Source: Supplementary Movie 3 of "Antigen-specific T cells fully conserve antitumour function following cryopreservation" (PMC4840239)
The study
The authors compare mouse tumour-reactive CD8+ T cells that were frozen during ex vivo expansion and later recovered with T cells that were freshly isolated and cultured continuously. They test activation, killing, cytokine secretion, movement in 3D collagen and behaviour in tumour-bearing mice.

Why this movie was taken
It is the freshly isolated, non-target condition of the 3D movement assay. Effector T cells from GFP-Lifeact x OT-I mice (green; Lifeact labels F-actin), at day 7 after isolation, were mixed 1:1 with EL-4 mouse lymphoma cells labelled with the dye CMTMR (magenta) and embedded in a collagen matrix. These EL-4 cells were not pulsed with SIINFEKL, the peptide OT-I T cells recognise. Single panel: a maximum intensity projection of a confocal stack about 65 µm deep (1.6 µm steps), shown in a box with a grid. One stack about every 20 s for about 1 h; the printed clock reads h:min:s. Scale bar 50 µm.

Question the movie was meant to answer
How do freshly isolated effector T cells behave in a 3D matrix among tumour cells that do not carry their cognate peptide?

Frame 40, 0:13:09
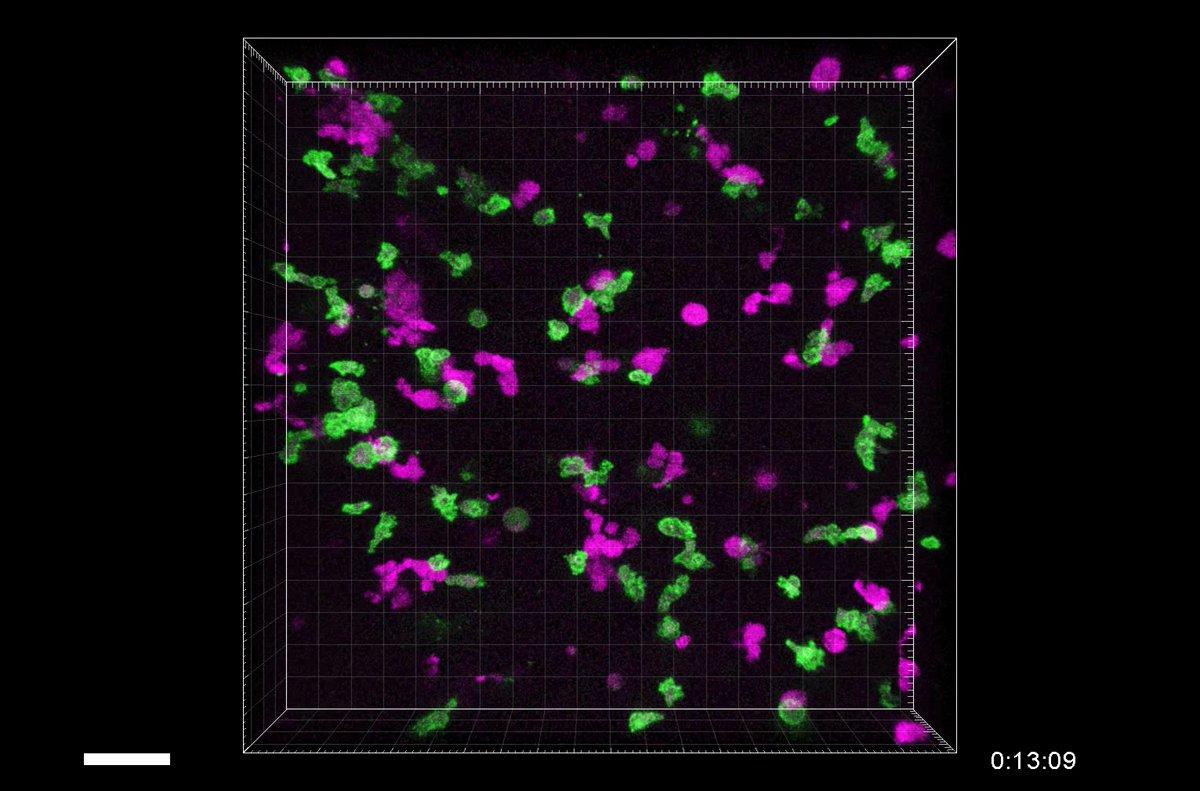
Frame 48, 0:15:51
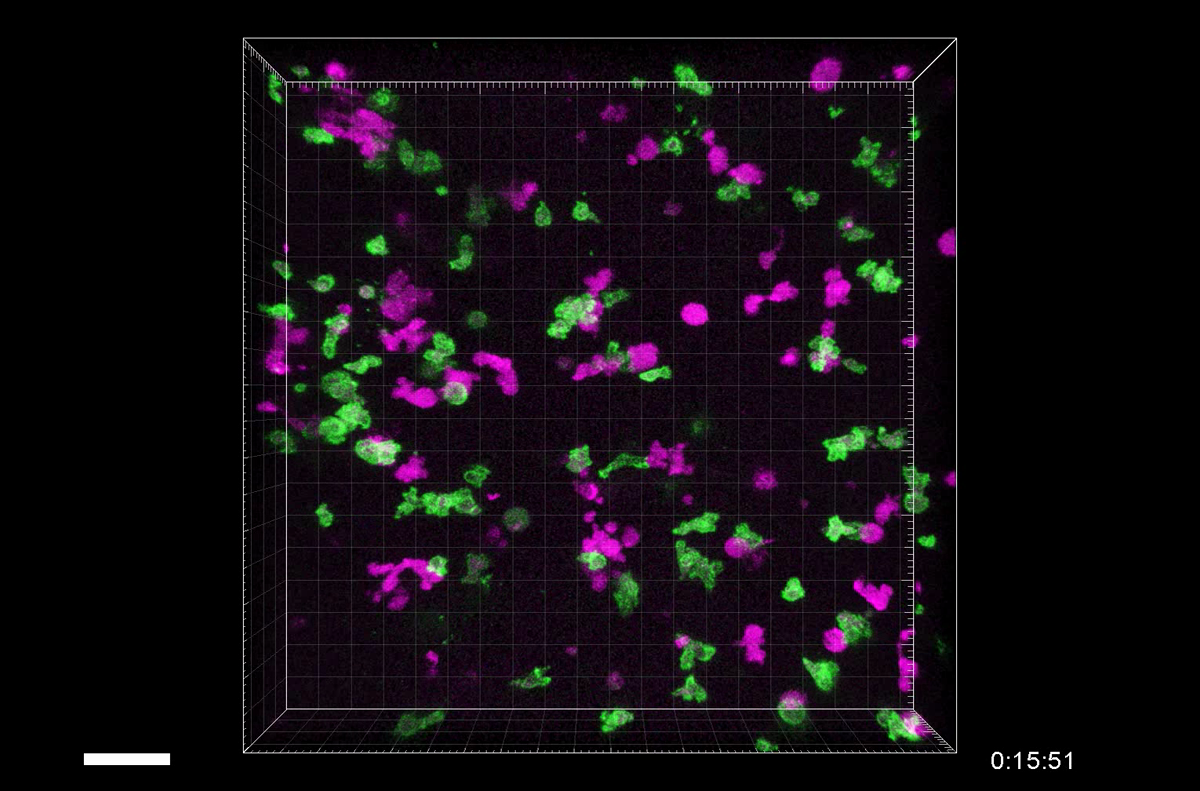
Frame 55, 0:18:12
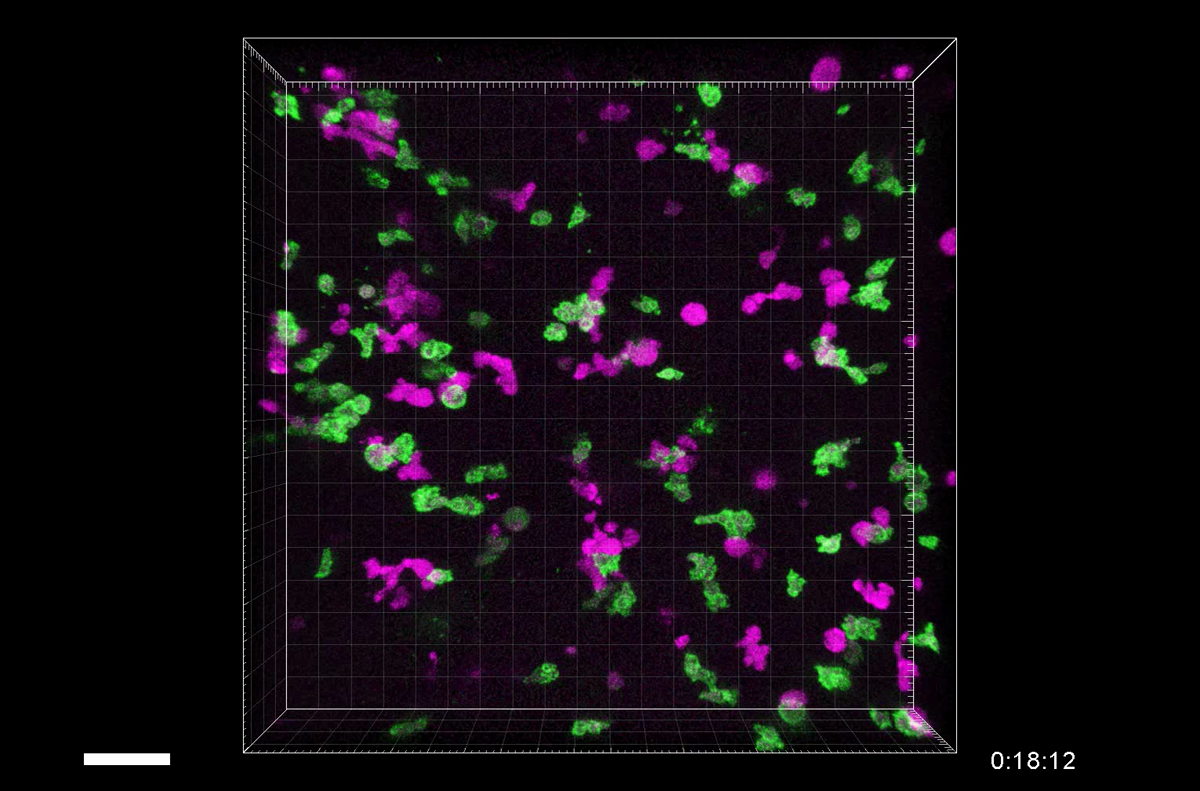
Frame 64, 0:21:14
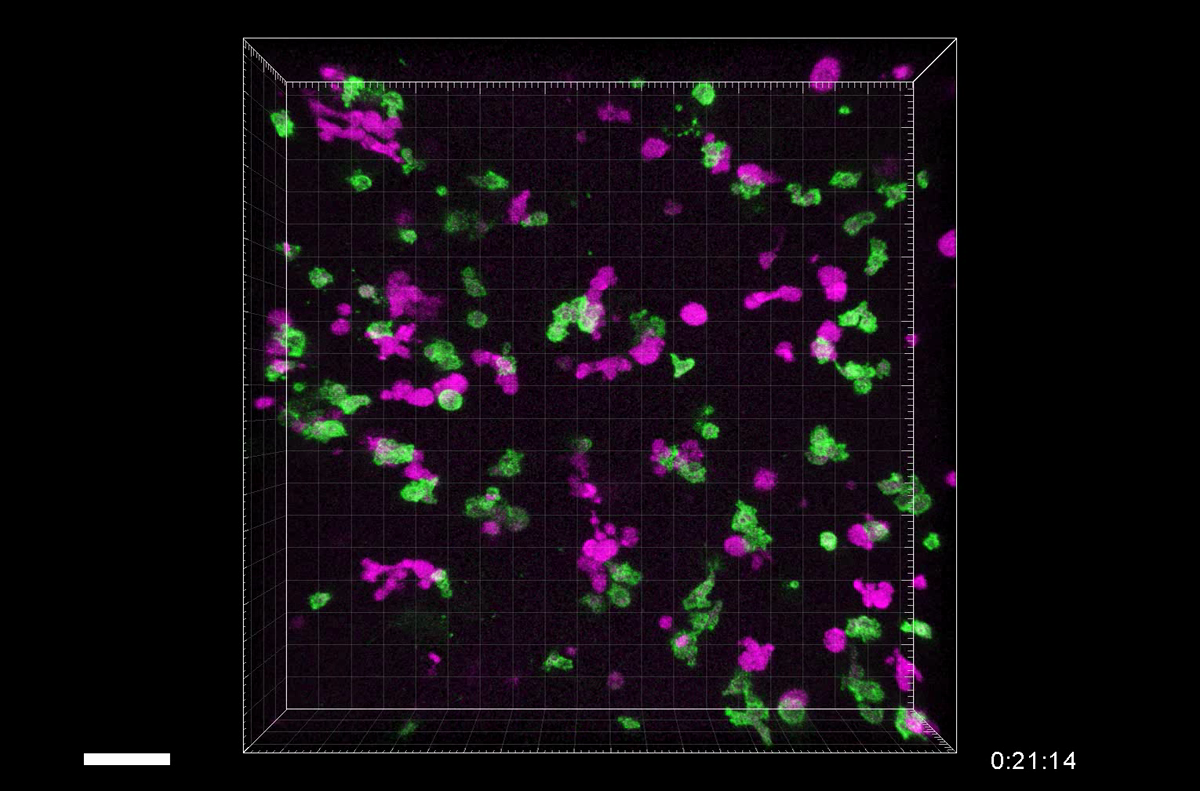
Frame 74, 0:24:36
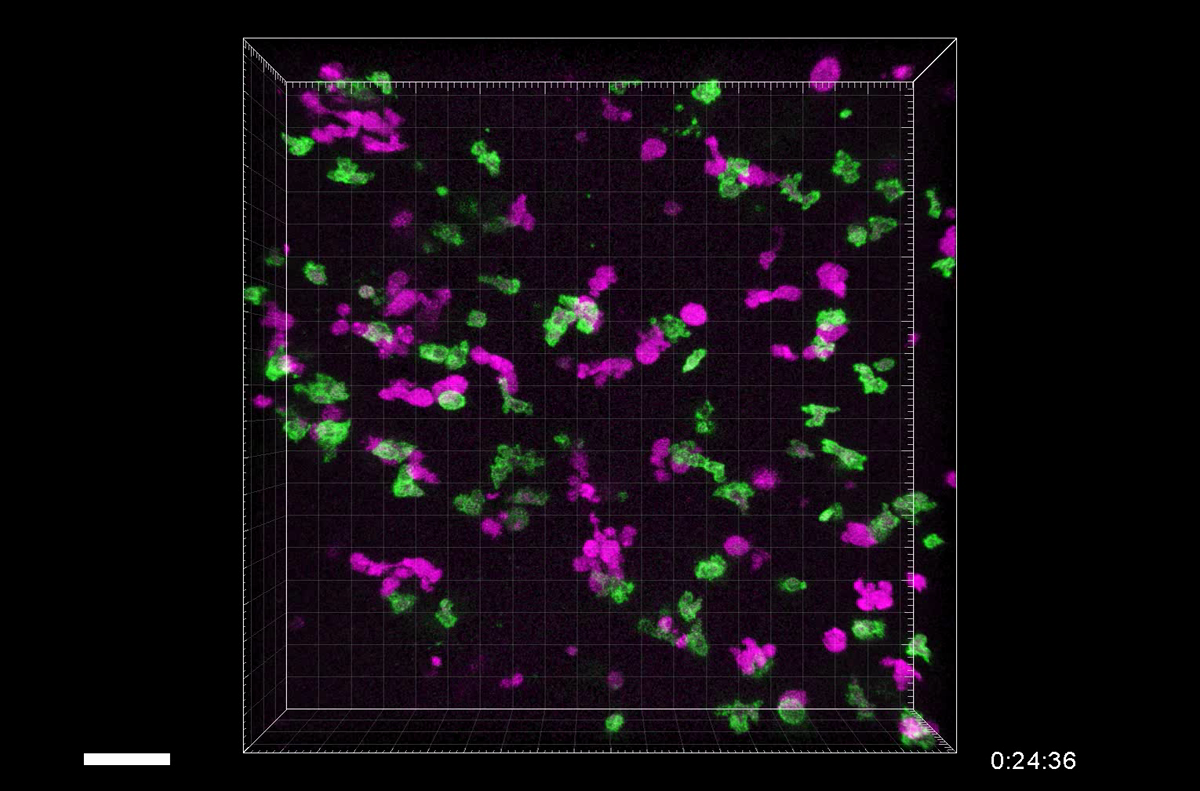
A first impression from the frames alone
A T cell stays near one lateral position for much of the movie while repeatedly dimming and returning. Seen: a compact T cell occupies nearly the same projected spot in most sheets. It is bright near frames 47-57, a dot at 64, a small cell at 72-77, dim at 82-83 and 93, clear again at 123-128, bright at 144-145 and almost gone by 172-174. Notes 8 and 9 explained one disappearance as leaving the depth but did not link the series. Frame gaps mean identity is probable, not proven. Inference: the cell may shuttle up and down a narrow vertical matrix channel, be caged in a pore near the edge of the imaged depth, or have cycling cortical F-actin. If it shuttles, some cells scored as slow are motile along the unseen axis.

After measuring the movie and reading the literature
A stalled T cell at the imaging edge
One T cell in this movie stays in the same place sideways for about 46 minutes while its image once shrinks to a dot and regrows, which is best explained, though not proven, by the cell slipping about one cell thickness out of the imaged slab and back.

No depth was measured: the movie is a projection, so the decisive test cannot be run.

Most T cells in this gel crawl past unpulsed EL-4 tumour cells. One, at the lower right, arrives by about frame 36 and stays until frame 175. Its centre varies by about 2 px, near 1.2 um, for some 46 minutes. The first reader's observation is real, but "repeatedly" needs narrowing: this one cell has one near-loss with return and one final loss, with partial waxing and waning between.

The near-loss is informative. The cell shrinks to a dot, fades to a smear for two frames, and regrows in place. If the whole cell had simply dimmed, the dot should have had a peak near 60; it was 168-187, while faint surrounding signal spread to about twice its area. This is what a cell leaving through the last optical slice should do: a small cap stays sharp and the rest blurs. Thirteen of fourteen other T-cell track ends in open gel could be scored, and they kept a median 71% of peak as area collapsed, so the pattern looks ordinary, though their being depth exits is assumed. Focus drift was within about 1 um.

Several measurements do not help. I first read the hollow ring as a thin section; a re-centred control withdrew that, since 46% of compact objects are as hollow. Perspective shifts do not follow brightness, so the stack face is unknown. The final loss is gradual and less telling. Green reappears near the same spot at 4 of 16 open-gel ends over longer gaps, so identity rests on the short gap and continuous regrowth. Actin condensing into one focus inside the stack remains possible, about 15%.

My reading, about 75%, is a live, laterally stalled cell crossing a stack face by about one cell thickness, once out and back. Why it stalled is untested; collagen was not imaged. Channel shuttling is not supported beyond that one cycle. The same collapse and regrowth was found in 1 of 398 track segments here, this cell, and in none of 855, 316 and 389 segments of the other three movies.

The paper tracked in 3D, and its Figure 2 already includes non-target T cells with arrest coefficients up to 1. Confined, arrested NK cells in collagen are described in PMC6650390. What is left is a single example, mainly useful as a caution when reading projections.

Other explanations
Shuttling up and down a vertical matrix channel, about 10%. For: fixed x,y, loss and return. Against: 1 return only, 2-frame near-loss; in-view diagonal range about +/-5 px, or about +/-9 um if no sideways motion cancelled it. Excursion outside the stack is unmeasured.
Cell inside the stack contracting or reorganising F-actin, about 15% (raised, because the ring evidence failed). For: Lifeact reports F-actin; rings are common in this movie. Against: uniform dimming rejected and halo spreads. Condensation of actin into one bright focus, with the remaining label dim, would also give a dot in a halo and is not excluded.
Caging in a pore, adhesion or a spontaneous pause: alternative causes of the stall, compatible with any of these; inseparable without a collagen image.
Replacement by a second T cell, about 5%. Against: 0.95% chance by position in 2 min, continuous regrowth. For: green reappears within 5 px at 4 of 16 open-gel ends over up to 40 frames, and a follower in the same pore is not random.
Dying cell, about 3%: late protrusions argue against; no death marker.
Focus drift, bleaching, codec, about 2% together: drift within about 1 um, signal returns, key-frame peaks every 12 frames do not match the events.

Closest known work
Nearest: PMC6650390 (opened). NK cells in collagen; about 18% of cells spend almost all their time in migration arrest, some confined to a small volume, with stop-and-go switching. Same: a stalled lymphocyte in a collagen gel. Differs: NK cells, 9 h, population data; no collapse and return of one cell's image. What is left as new is only this single example.
PMC8416057 (opened): human CTLs; more low-velocity, low-persistence cells in dense collagen. No single-site case.
PMC8700135 (opened): review of how limited observation windows bias migration measures. Same sampling issue, no such case.
PMC10384826 (opened): calls CTL movement in collagen-fibrin gels poorly defined.
PMC7237209 (abstract only): persistent cell-to-cell speed differences in T cells in vivo.

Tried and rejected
Ring as proof of a thin section: rejected by its own control. Perspective as a depth gauge: gives a loose bound, does not follow brightness. Wide-annulus haze: flat; the low-level area measure works. First occupancy screen swamped by box lines, redone (printout cut off late in Movie 4). First neighbour-exit segmentation used a misplaced search box and is partial; replaced by the count of all open-gel ends. Screened candidates viewed in a check were steady or passing cells, target-bound cells or debris (for example 665,130).

